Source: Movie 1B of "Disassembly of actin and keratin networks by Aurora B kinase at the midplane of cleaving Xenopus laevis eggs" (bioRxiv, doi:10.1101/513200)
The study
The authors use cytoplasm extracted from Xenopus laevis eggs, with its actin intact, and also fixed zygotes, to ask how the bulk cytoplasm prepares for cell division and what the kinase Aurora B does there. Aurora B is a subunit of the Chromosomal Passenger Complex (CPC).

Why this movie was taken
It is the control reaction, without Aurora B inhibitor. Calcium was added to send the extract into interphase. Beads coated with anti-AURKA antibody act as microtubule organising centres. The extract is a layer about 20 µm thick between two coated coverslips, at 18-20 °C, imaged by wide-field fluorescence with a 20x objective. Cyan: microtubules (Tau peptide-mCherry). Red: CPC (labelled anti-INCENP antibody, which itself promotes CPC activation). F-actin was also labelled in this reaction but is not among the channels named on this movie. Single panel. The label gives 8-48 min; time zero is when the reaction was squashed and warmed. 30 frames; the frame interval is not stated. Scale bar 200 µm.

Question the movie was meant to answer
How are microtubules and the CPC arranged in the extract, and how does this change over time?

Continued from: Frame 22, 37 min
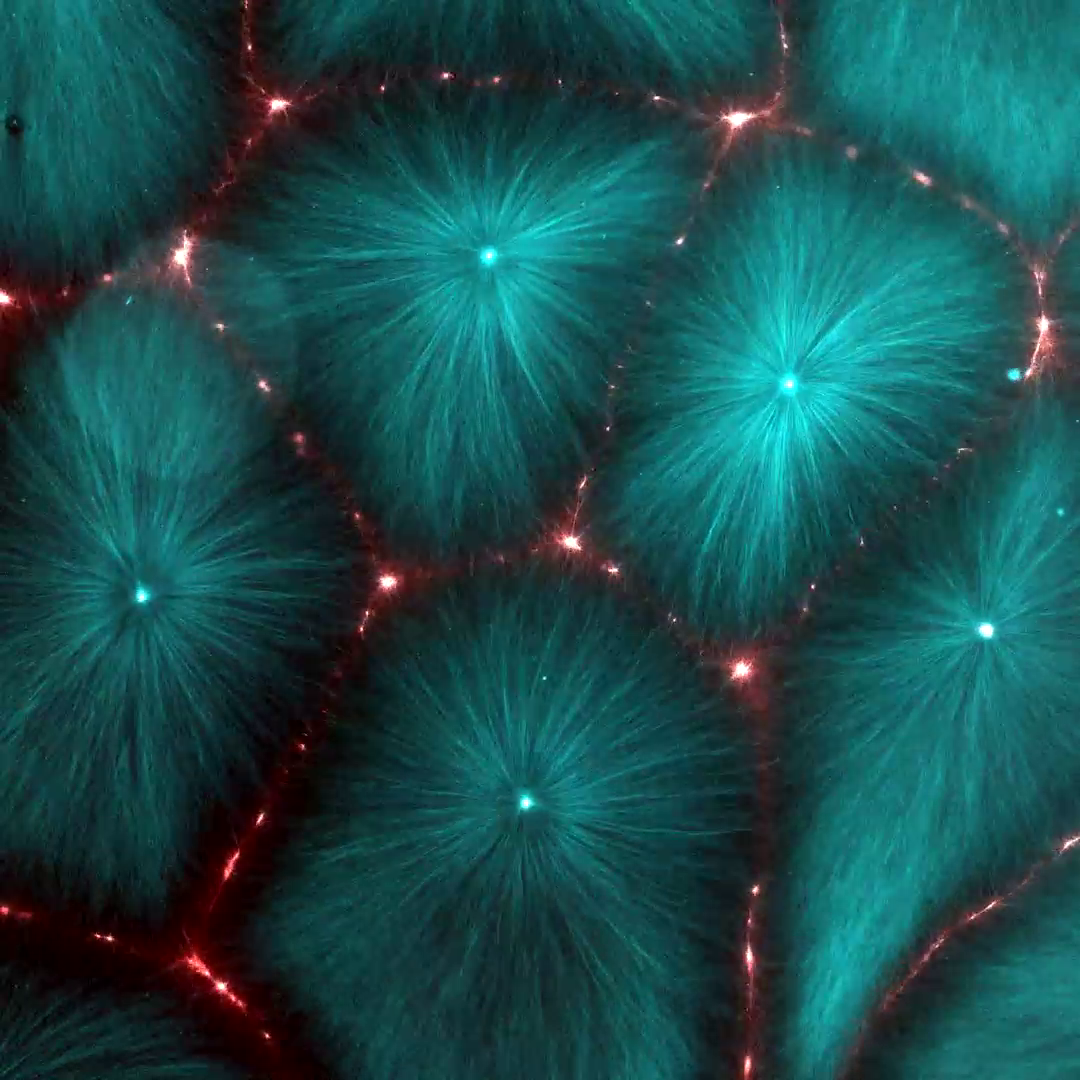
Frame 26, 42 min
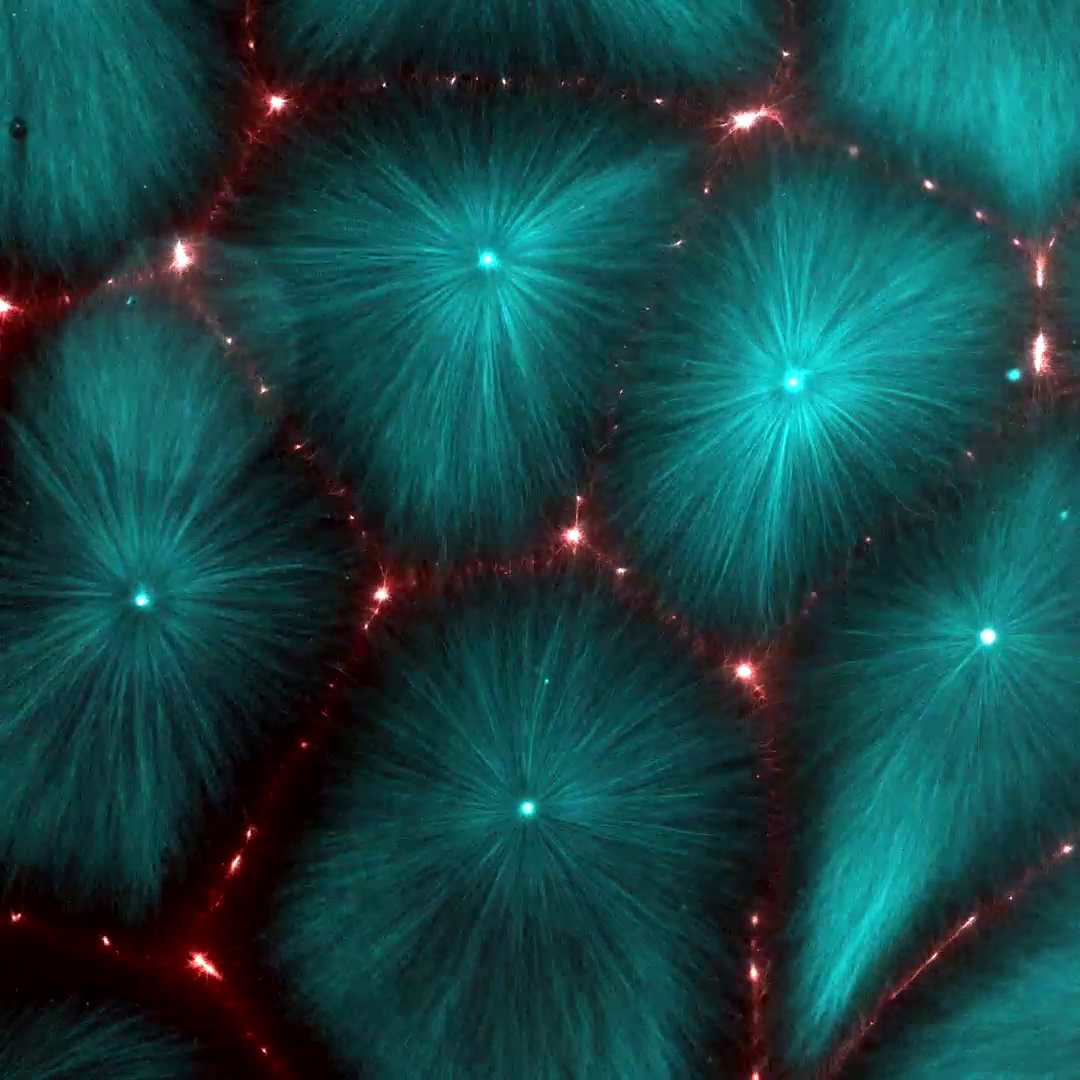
The asters keep their territories but draw back from their shared boundaries, and the microtubule-poor area grows from about 59 to 65% of the field. The right aster's lower tail retreats from the right-lower line and becomes a narrower, brighter wedge, about 50 µm wide. Its total microtubule signal falls only slightly as it narrows, which favours microtubules being gathered into a tighter array over loss of ends alone, though both may occur. Actin contraction could contribute, since the F-actin record of this reaction shows the actin-rich interiors shrinking too.

CPC condensation and recruitment coexist. At the central aster's upper corner beside the right aster, the link between the fresh arm and the older streak breaks at 37-38 min. The older streak shortens into a clump beside the nearly stationary particle, while the arm gathers toward the new three-way corner, so a bare gap opens between them. Bundles therefore probably collect toward both ends of this short boundary. In the gap below the upper right-lower junction, fine CPC streaks cross the boundary, sparse at 37 min and more numerous afterwards, suggesting new or persisting bundles recruit CPC again.

Central and lower beads separate by about 6 µm more, so the movement is slow but not finished.

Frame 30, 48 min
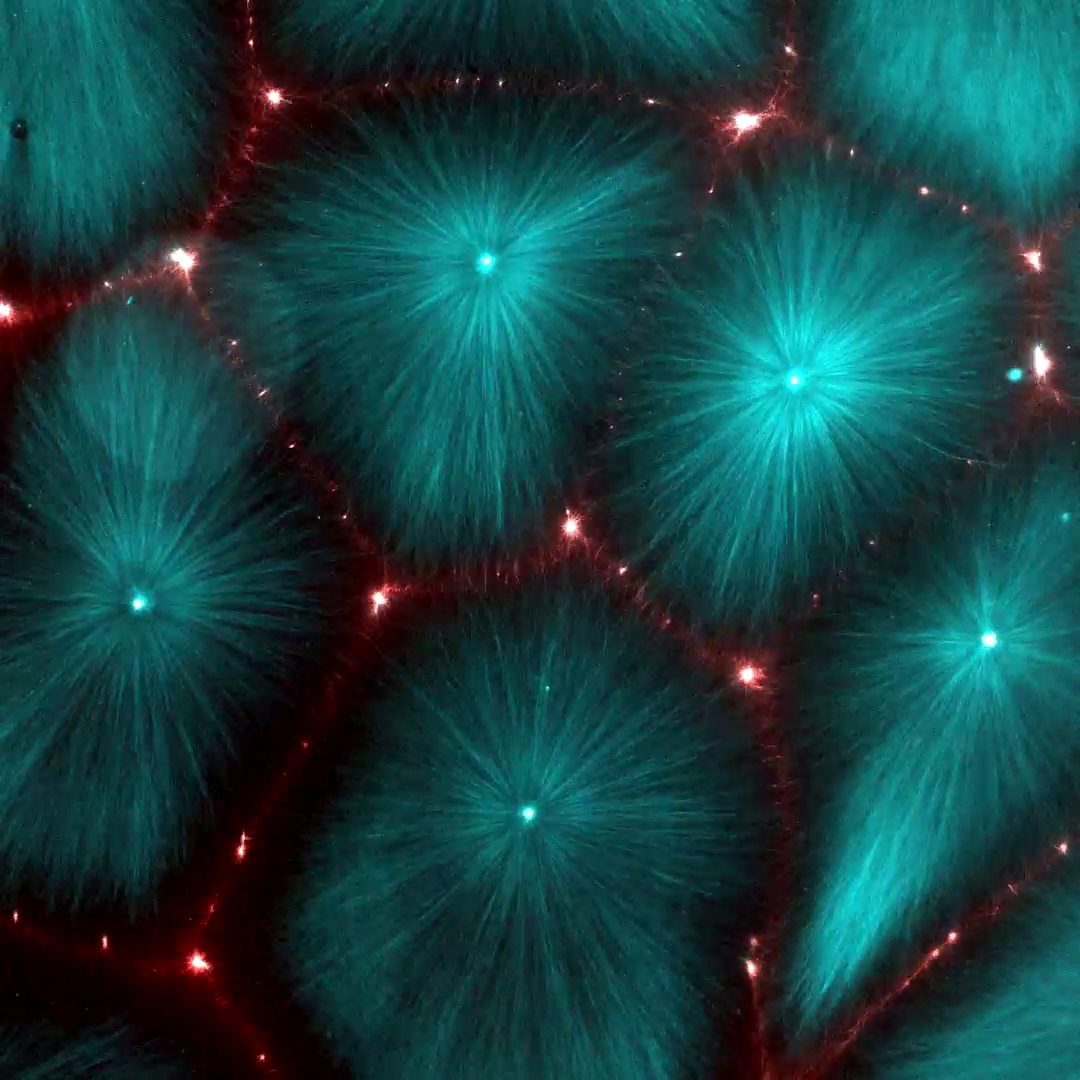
The extract has settled into a slowly contracting mosaic, with the CPC still coarsening along its edges. At the central aster's upper corner beside the right aster, the upper streak rounds up into a compact clump by 47-48 min while the lower clump recedes farther from it, supporting collection toward both ends of that boundary. Two left-lower foci close up into nearly one, and a short spike above the central-upper-lower junction is drawn in. Bundles are probably sliding together and clustering, although local CPC loss remains possible. Fine crossing streaks persist on the upper-lower line and in the right-lower gap, so coarsening has not consumed every bundle.

Microtubule-poor corridors grow from about 65 to 68% of the field as the right aster's tail tip retreats and edges draw in. Signal near the beads rises a little, by about 5% around the central bead and 15% around the right one, while the aster edges dim. Inward gathering or renewed nucleation could explain this, with display scaling contributing. The rise is too small to rebuild the dense cores lost earlier.

Central and lower beads still move apart at about 1 µm/min, a tenth of their early speed, while upper-central spacing holds: aster separation is slowing to a close, but boundary remodelling is not.

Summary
Bead-nucleated microtubule asters expand through interphase egg cytoplasm until they meet, and their contacts recruit the CPC, dividing the extract into cell-sized territories. At 8 min the asters are separate and CPC signal stands out only at beads. They grow at roughly 25-30 µm/min, probably with nucleation away from the beads. Faint CPC bands appear by 11 min where edges first meet, brighten by 12-15 min, then spread sideways. By 26 min they form a nearly closed network, and the last contacts fill in around 31 min.

Asters with early, strong CPC boundaries move apart: central-lower bead spacing rises from about 260 µm at 8 min to 430 µm at 48 min, mostly before 26 min. Dense cores disperse from about 22 min, and the dark rings left around several beads later partly refill. From 20 min onward, continuous CPC lines coarsen into bars, foci and bright nodes, probably as antiparallel bundles cluster. By 48 min separation has slowed to about 1 µm/min, while microtubule-poor corridors expand from about 58% of the field at 31 min to 68%.

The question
The movie answers the descriptive question clearly. Microtubules form radial asters with sparse shared edges, and the CPC concentrates along those edges. The 8-15 min frames show recruitment as edges meet, 26 min shows the network nearly closed, and 37-48 min show coarsening and corridor growth. The strength of recruitment varies more than its timing: the upper-central boundary has a faint CPC band by 12 min but needs until about 19 min to become a clear line.

It answers the mechanism only partly. Polarity and antiparallel overlap are inferred. The separate F-actin record of this reaction shows actin disappearing along the brightest CPC lines from 12-14 min and along the fainter ones from about 18 min. In the parallel reaction with the Aurora B inhibitor barasertib, no CPC lines form; microtubule-poor strips still appear between asters but stop expanding after about 31 min. One field per condition limits this comparison. The anti-INCENP label promotes CPC activation, so recruitment may be stronger or earlier than normal.

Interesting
1. CPC lines coarsen into nodes with fine radiating streaks (26-48 min). CPC-bound bundles may slide and cluster: one long streak contracts from both ends, and its link to a newer arm then breaks, leaving a clump at each end. The coarsening is clear; its cause is uncertain, because local CPC loss could contribute. Photoactivated CPC and EB1 tracking, with kinesin or dynein inhibition, would separate these.

2. Neighbours separate unequally. Central-lower and central-right beads end 170 and 100 µm farther apart, while upper-central spacing stays near 280 µm. CPC and actin loss do reach that boundary, but the upper aster is also moving away from its bright outer arc, toward the central one, so opposing movements may cancel. In similar extracts close asters separate and distant ones approach, evening out the spacing; dynein and actomyosin both contribute, and Aurora B inhibition was reported to block the movement (PMC7759381). Here one pair in the barasertib field still moved from about 206 to 271 µm apart, so that block may not be absolute. Many pairs, with and without CPC, would test it.

3. The right aster's tail narrows into a brighter wedge (34-42 min) with little loss of total signal, then its tip retreats. This suggests gathering of microtubules beyond simple end loss; I am moderately confident, given possible display scaling. The actin-rich interiors shrink in parallel, so contraction of the whole gel is a good candidate. Microtubule photomarking, with dynein or actomyosin inhibited, would distinguish inward transport from depolymerisation.

